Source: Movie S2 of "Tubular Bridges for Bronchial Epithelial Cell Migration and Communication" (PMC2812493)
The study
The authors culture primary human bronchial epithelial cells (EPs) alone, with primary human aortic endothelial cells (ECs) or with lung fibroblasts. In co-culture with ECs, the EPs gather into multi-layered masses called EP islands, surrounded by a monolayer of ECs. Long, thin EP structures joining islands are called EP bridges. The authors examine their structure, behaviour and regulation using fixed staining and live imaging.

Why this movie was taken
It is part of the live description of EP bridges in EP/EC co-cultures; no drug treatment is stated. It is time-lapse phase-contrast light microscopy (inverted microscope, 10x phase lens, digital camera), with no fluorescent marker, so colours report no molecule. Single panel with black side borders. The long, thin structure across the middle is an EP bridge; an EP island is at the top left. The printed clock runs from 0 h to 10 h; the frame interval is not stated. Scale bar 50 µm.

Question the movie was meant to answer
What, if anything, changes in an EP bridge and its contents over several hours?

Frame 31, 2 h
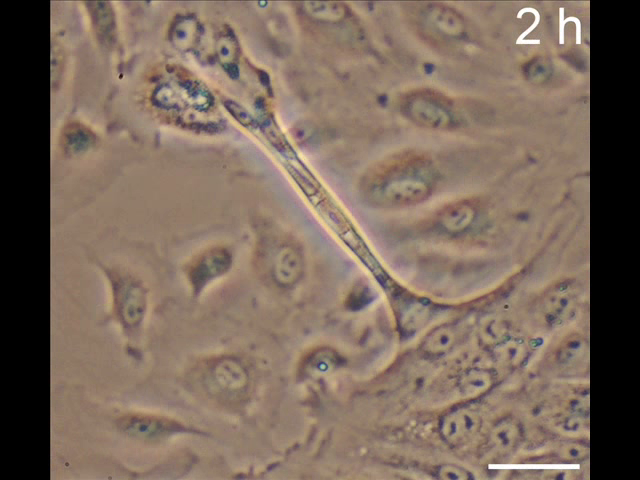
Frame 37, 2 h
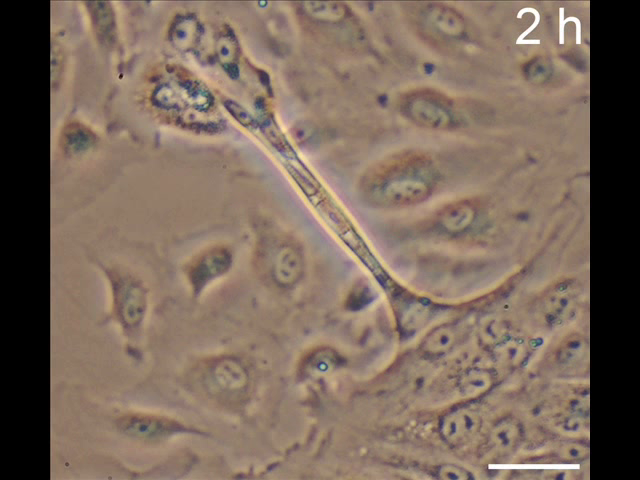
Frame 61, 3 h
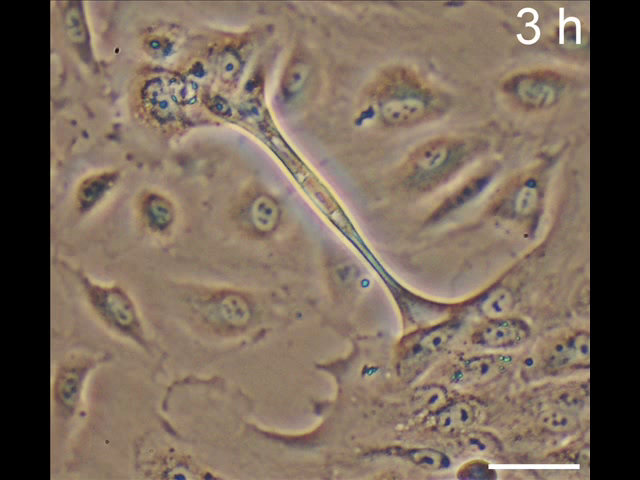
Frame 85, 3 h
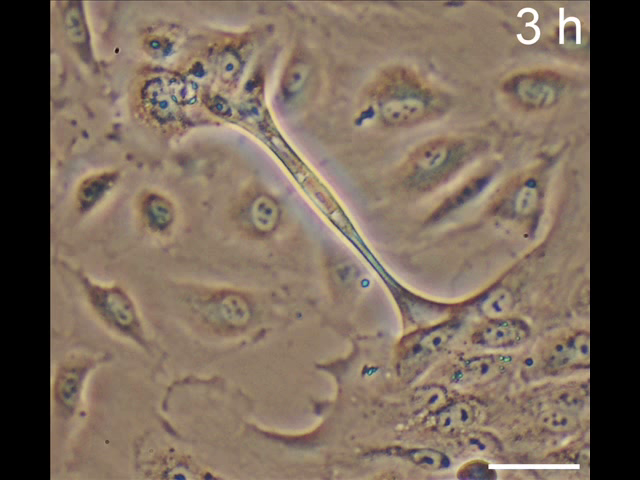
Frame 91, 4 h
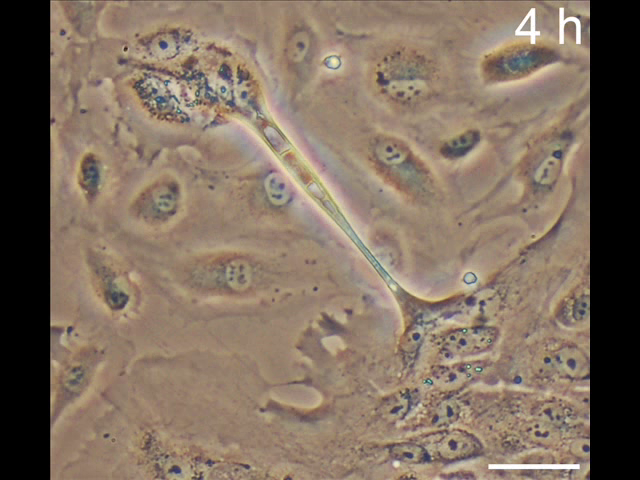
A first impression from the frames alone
A granular, vacuole-bearing EP segment advances in steps, stalls at the island mouth, then leaves the strand. Seen: from 2 to 5 h the granular segment and its small profile move toward the island at three successive clock times, while the far web stays nearly in place. At 6 h the distance from the web no longer grows. At 8 h the swelling is shorter and wider, and by 10 h a rounded vacuolated body lies among island EPs beside a slender strand. Inference: EP material, possibly a cell body, transfers along an existing bridge, and delivery is limited by entry into the island rather than by the strand. The stall coincides with island EPs crowding around the bridge end, so a gate or jam at the mouth is possible. Gaps of an hour or more and the lack of a nuclear label leave whole-cell passage unproven.

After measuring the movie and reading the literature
Cell joins island along bridge; jam unproven
In one bridge, a vacuole-flanked segment that is probably a cell moves into an island of airway cells, as the authors already showed; its brief halt near the entrance happens while the island also shifts or spreads toward it, so eight photographs can neither show nor rule out a jam.

What could not be tested comes first: no nucleus or membrane is labelled, there is one bridge, and the file holds eight photographs. Whole-cell passage and an entry gate are therefore inferences.

The observation stands. Measured from the far web, the small ringed profile sits at about 47, 63, 87 and 105 um at 2, 3, 4 and 5 h, and a clear box behind it keeps pace by eye. Template matching supports the 2-3 h and 4-5 h moves for both landmarks and the 3-4 h move for the box only; for the profile it contradicts the eye (-1.7 um), at a time when the profile is hidden. All three landmarks halt at 5-6 h. The bridge thins behind the segment. At 10 h a vacuolated body lies among island cells. Its front vacuole matches between 8 and 10 h (r 0.80) but not between 6 and 8 h, so identity is likely, not proven.

Is the halt a jam? My first island measurement used the segment's own position and was partly circular. With nine independent masks, the island centroid moves toward the segment at 5-6 h in 9 of 9 masks, and at 6-8 h in 7 of 9. The gap between segment and island closes in 9 of 9 masks at both intervals using the eye position, but in 7 of 9 at 6-8 h using the template position. The front vacuole already borders island cells at 5-6 h. Arrival explains the halt most simply. However, cells spreading around the bridge end would also shift the centroid, and that is the crowding the first reader proposed. At 8-10 h segment and island move away from the web together, so that gain is at least partly carriage. One halt in one bridge cannot link crowding to stalling.

Other movies add little. A travelling swelling appears in 1 of 5 opened (S3); by eye it slows mid-span and keeps moving near the far end, but an automatic tracker did not follow it reliably, so it is no test of the gate. S1 has vacuolated island cells with no segment passing through.

The source paper reports the event. Figure S8 arrows this segment at 0, 5 and 10 h, the text describes cells apparently migrating through elastic tubes, and Figure 4A shows another cell exiting over 7-10 h. Figures 3, 5 and 6 show related bodies, nuclei and migration. None analyses pausing or entry. What remains new is an untested idea, with low probability.

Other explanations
1) Entry-limited gate or jam (about 20%). For: 1 halt in 1 bridge, front vacuole at ~121 um at 5-8 h by eye, segment shortening, EPs around the bridge end. Against: gap to island keeps closing (9 of 9 masks at 5-6 h; 7-9 of 9 at 6-8 h). Crowding versus stalling cannot be correlated with n = 1.
2) Islands move and the segment is fixed to the strand (about 7%). Against: profile gains ~58 um from the web at 2-5 h while the centroid changes by -8 to +13 um (9 masks). For: at 8-10 h segment and island move together.
3) The 10 h body is another cell (about 15%). For: 2 h gap, web box and profile not traced to 10 h, vacuolated EPs sit in S1 islands with no segment passing through. Against: front vacuole matches at 8-10 h (r 0.80), though it failed at 6-8 h.
4) Only a nucleus or vesicle moves (about 12%). Against: boxes, septum and brown cytoplasm travel together at 2-4 h by eye. Figure 3A shows that small vesicle-like bodies can also move.
5) Re-cropping artefact (under 3%): distances are within-frame.

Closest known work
PMC2812493 (source, opened): same movie, same travel and entry; Figure 4A is a second, slow exit. Left over: only the kinetics measured here and the untested gate idea. PMC6222982 (opened, keyword passages): nanotube review, cargo transfer, lists the name 'epithelial bridges'; no cell passage in what I read. PMC6180646 (opened, keyword passages): nanotube formation and exchange in bronchial and pleural cells; different scale and cargo. PMC7921805 (abstract in search only): pauses of sperm cells in pollen tubes; analogy only.

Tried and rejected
First island mask was partly circular, because its cut followed the profile; replaced by 9 independent masks, which reduce the 5-8 h shift from about 30 um to between 6 and 37 um depending on mask, so the earlier figure is withdrawn. Clear-box thresholding was too noisy. An automatic S3 width tracker agreed with the eye at 6.5 and 8 h (242, 303 px), roughly at 9 h (325), but returned other peaks as strong or stronger at most times and missed the swelling at 12 h, so S3 speeds are eye readings and do not count as a test of the gate. The black speck was not used as a dish reference (specks shift against the fixed fibre in S1). Eight searches found no report of gating or stalling at island entry; weak evidence.

